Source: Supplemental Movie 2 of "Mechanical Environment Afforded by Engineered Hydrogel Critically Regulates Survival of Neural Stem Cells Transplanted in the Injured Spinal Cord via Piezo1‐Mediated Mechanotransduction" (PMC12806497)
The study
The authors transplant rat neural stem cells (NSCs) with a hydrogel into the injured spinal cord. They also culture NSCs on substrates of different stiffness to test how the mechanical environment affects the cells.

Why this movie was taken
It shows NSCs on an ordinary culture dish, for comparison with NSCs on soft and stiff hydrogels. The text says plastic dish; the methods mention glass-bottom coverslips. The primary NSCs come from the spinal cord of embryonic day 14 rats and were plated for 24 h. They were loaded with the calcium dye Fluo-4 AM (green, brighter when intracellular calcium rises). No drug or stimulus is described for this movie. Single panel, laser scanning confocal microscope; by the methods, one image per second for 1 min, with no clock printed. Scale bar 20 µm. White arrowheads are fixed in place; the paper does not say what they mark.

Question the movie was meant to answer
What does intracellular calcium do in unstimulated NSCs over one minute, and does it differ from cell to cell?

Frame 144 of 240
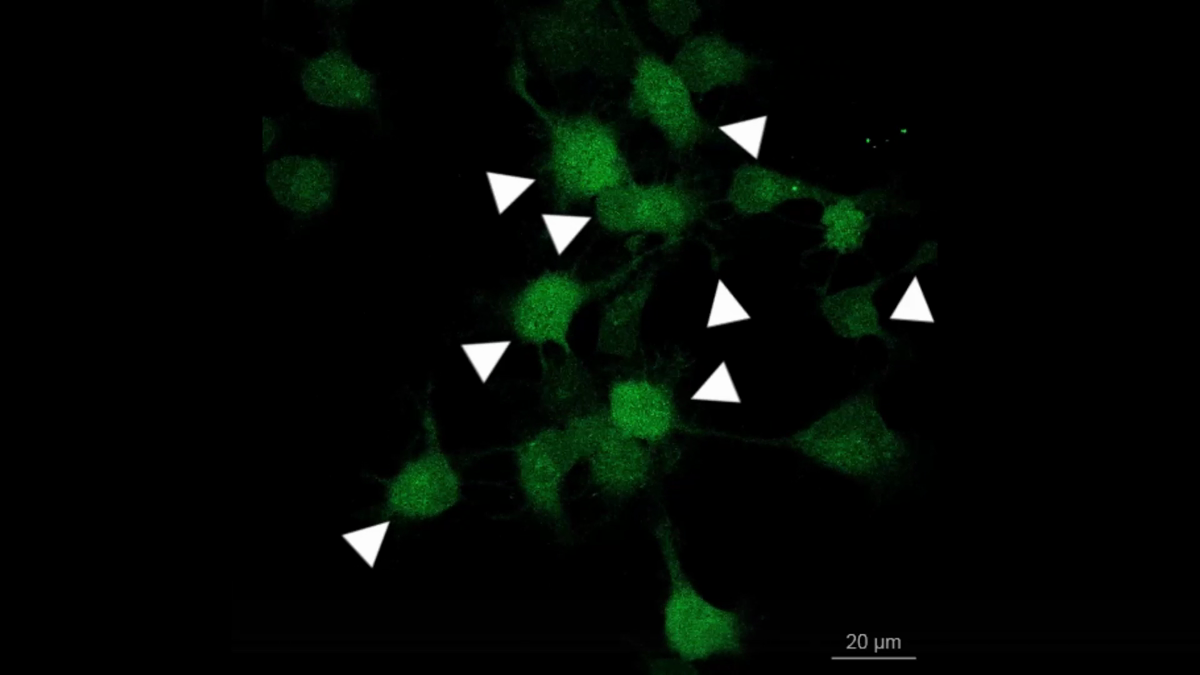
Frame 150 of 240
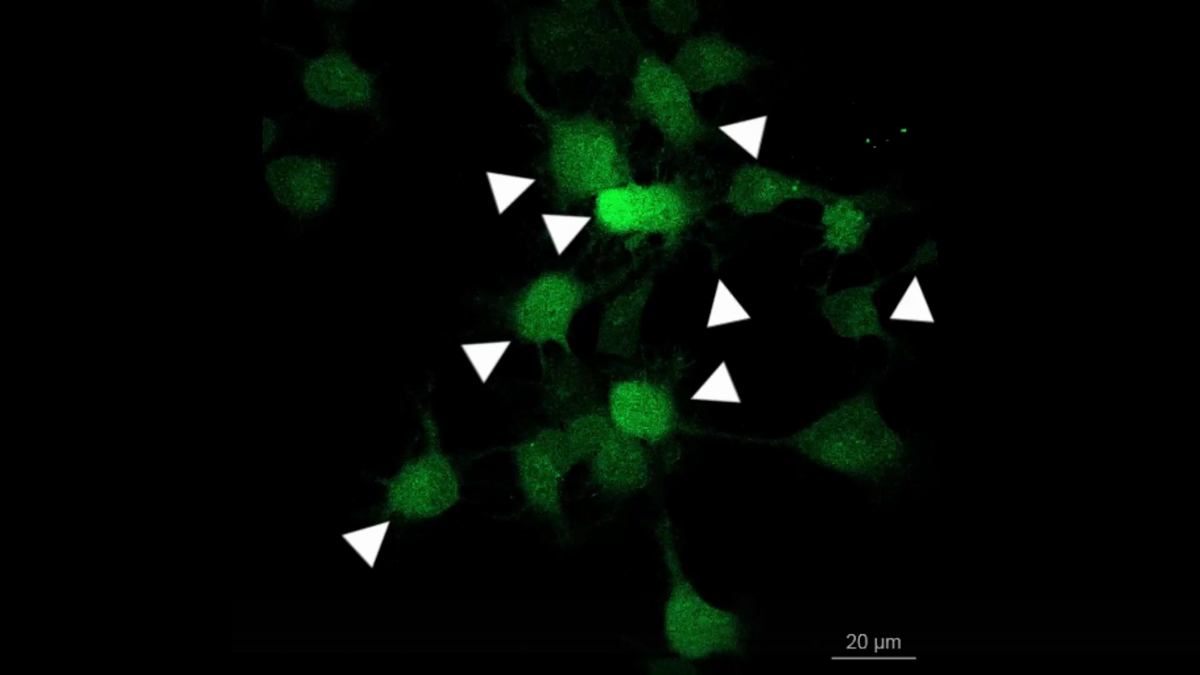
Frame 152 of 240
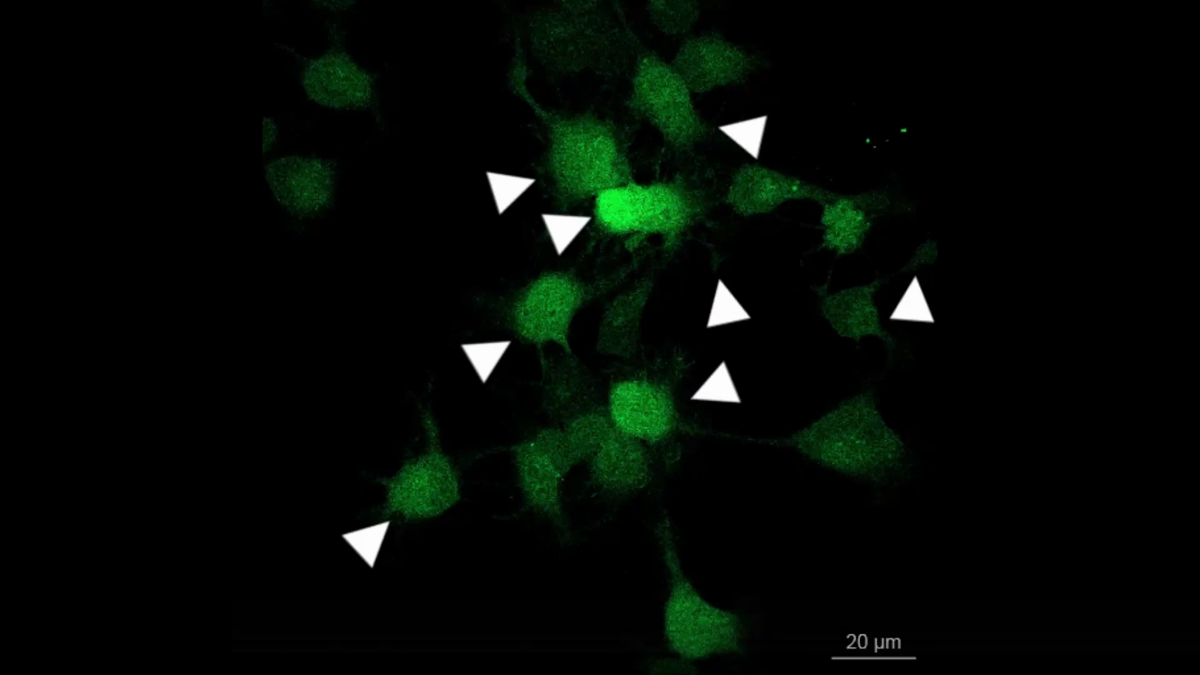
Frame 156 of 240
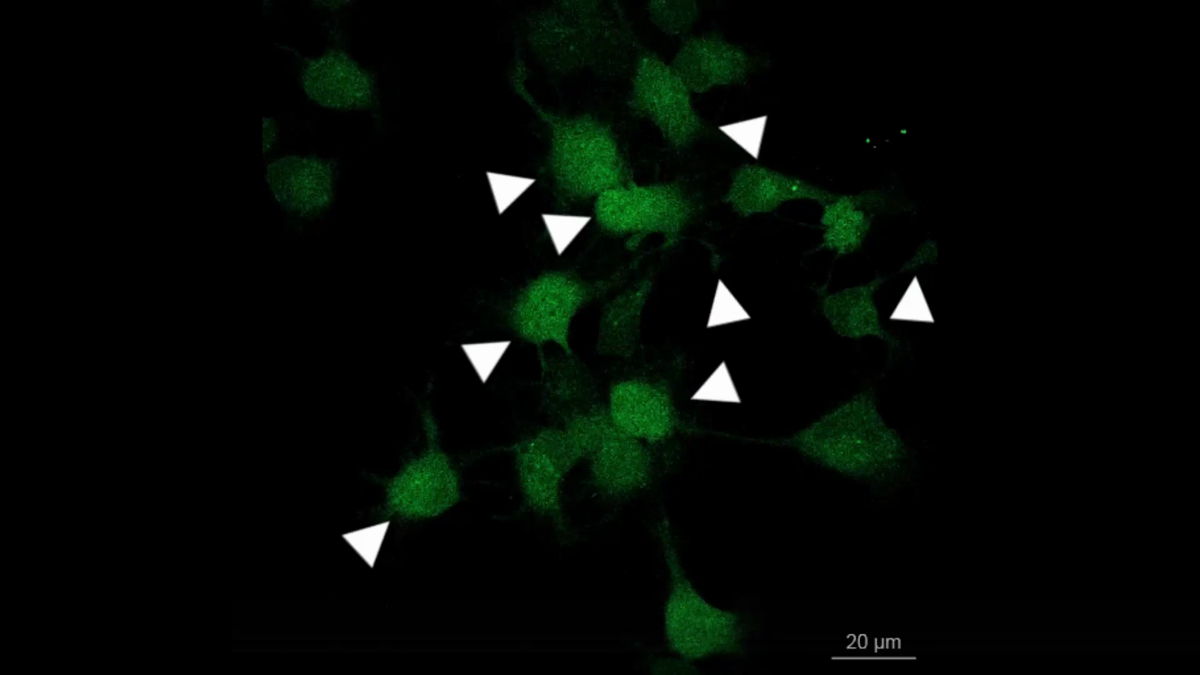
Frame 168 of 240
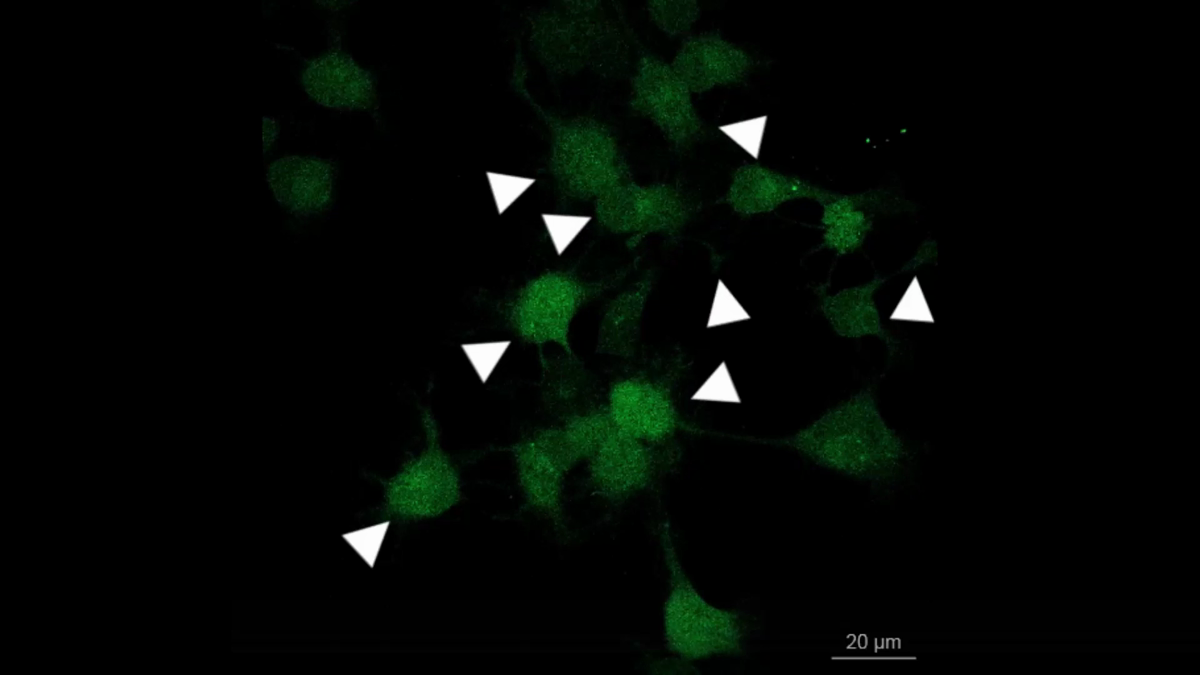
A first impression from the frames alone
One end of the firing soma reverses contrast: dimmest before the transient, brightest at its peak and into its fall, then dim again. Seen: at 140-148 the end against the round cell is darker than the middle and far end, with a fairly sharp border. The far side brightens first. At 150-152 the dark end becomes the brightest region in the field, stays brighter at 156-160, evens out by 165 and is dim again at 168-169. A fixed thickness or dye-loading difference cannot reverse like this. Known: Fluo-4 can respond differently in nucleus and cytoplasm, and nuclear calcium often lags and outlasts the cytosolic signal. Inference: this end may be a nucleus whose calcium is amplified or follows late, which could couple a spontaneous transient to gene expression. A separate overlapping cell is the main alternative.

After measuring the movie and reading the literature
Likely cell nucleus brightens late and most
During a spontaneous calcium pulse in a cultured neural stem cell, one rounded part of the cell body, probably its nucleus, lights up about one image later but ends up brighter for longer than the rest, much as the nucleus is already known to do with this dye.

What could not be tested comes first: there is no nuclear stain, membrane dye or calcium calibration, so the identity of the bright end and its true calcium level are inference. The rise also rests on few images; the movie holds only 25.

The focal cell lies against a large round cell. Its inner end is a smooth oval with a sharp border against a zone carrying a constant bright spot, like an off-centre nucleus beside dye-filled organelles. In the first image of the pulse the far end has gained more (1.88-fold v 1.48). In the next the rounded end has gained 4.89-fold against 2.99. It stays brighter for two more images, evens out, and is then 13% dimmer. Beforehand it was dimmer than the middle but not reliably dimmer than the far end, so the first reader's description is only partly right.

The first reader argued that a fixed difference cannot reverse. It can, if one part holds dye that does not respond. Fixed differences cannot, however, give two values of one end for one value of the other: at a far-end brightness of 87 the rounded end reads 70 rising and about 135 falling. The ends share scan rows and the rounded end has no pixel at 250.

I then counted. In 16 firing cells from three movies, a compact domain gained brightness relative to the rest in 14. A full reversal and return occurred in only 3. Of 8 cells whose rise could be compared with their fall, 4 lagged clearly, 2 weakly and 2 not at all. The best match is a DMSO-treated cell in movie S4, whose dim oval end rises an image late, overtakes and dims again, though partly saturated. Regions were chosen after seeing the peak, which favours the 14. So relative gain is common among the cells measured; the lag is not general. A single domain in separated cells speaks against overlapping cells as the common cause, but does not exclude one here.

The paper plots one trace per cell, and its legends show no nuclear split. The nearest opened work finds late, slow nuclear Fluo-4 signals in heart cells. Another warns that the dye behaves differently in nuclei. In hippocampal neurons the nucleus rose last in one study, and another found no envelope delay.

What is left as new is the cell type, the spontaneous setting and a larger nuclear brightness, which may be dye behaviour. I judge this an ordinary case of a known kind; amplification and gene effects are untested.

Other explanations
1) A second overlapping cell firing just after the first, about 15% for the focal cell. For: sharp border, different time course. Against: shared onset and decay, and one compact domain inside several separated cells. A membrane dye would decide; not available.
2) Fixed differences only, about 5% alone. A calcium-insensitive bright spot plus a steeper response in L can give a reversal, contrary to the first reader. It suits S3 A and B, which show no lag, but fails for frame 149 here (70 rising v 135 falling at the same R).
3) A wave arriving from the process side: probably contributes to the lag (the frame-149 ratio map grades from the far tip; in S4 786,155 the process-side part also rises first); it does not by itself explain the greater amplitude.
4) Saturation, gamma, codec, scan skew: unlikely for the focal cell (same rows, no L pixel at 250, last frame of each hold used; a monotone display curve gives no loop). Saturation does limit S4 and S5.
5) Bleaching: affects the early images of the round cell's loop; its decisive comparison is 119 (118 v 142 expected), two images before the decline.

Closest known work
Nearest: PMC4405540 (opened). Fluo-4 AM, neonatal heart cells: nuclear transients peak and decay later. Same dye, delay and slow decay. Left as new: only the cell type (embryonic spinal neural stem cells), the spontaneous event, and the larger nuclear brightness (they saw no significant amplitude difference).
PMC6373492 (opened): Fluo-4 in heart cells, slower nuclear decay, different nuclear Kd; warns that brightness is not concentration.
PMC9795003 (opened): Fura-2, hippocampal neurons, nucleus rises last; evoked, and smaller nuclear flux.
PMC1950097 (opened): Fluo-4, hippocampal neurons, no measurable delay at the nuclear envelope: opposed to a barrier, not to diffusion distance.
PMC8534573 (opened): spontaneous oscillations in rat cochlear-nucleus neural stem cells; no nuclear comparison in the passages read.
PMC3093572: could not be opened.

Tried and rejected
Against my reading: no lag in S3 A (z -1.1 to 1.6) and B (0.2 to 1.1); no reversible gain in S3 B and S4 797,363; full reversal in only 3 of 16; pre-event z of 1.7-6.4 in the focal cell. No rim around L brightening before its core (1.41 v 1.44 at 149), so no nuclear rim was shown.
Null check: within-cell spread of the peak/rest ratio in quiet cells was at most 1.25 (n=18, S3 25 kPa); 10 of 15 firing segments there exceeded it, 5 did not. The spread has no direction, and some segments cover two cells or process edges. The main movie gave no quiet cells by this rule because of bleaching, so it has no null there.
Not lag-testable: hub (no intermediate image), bottom-left (no decay), S3 D and E and soft-gel cell (no rise recorded), S4 693, 797 and CytoD (onset missing or saturated).
Corrected: my first report said S4 had no domains; that came from a coarse, saturated map and was wrong.
Rejected: linear and quadratic one-to-one models (residual -49 and -35 at 149). A check failed on frame numbering.

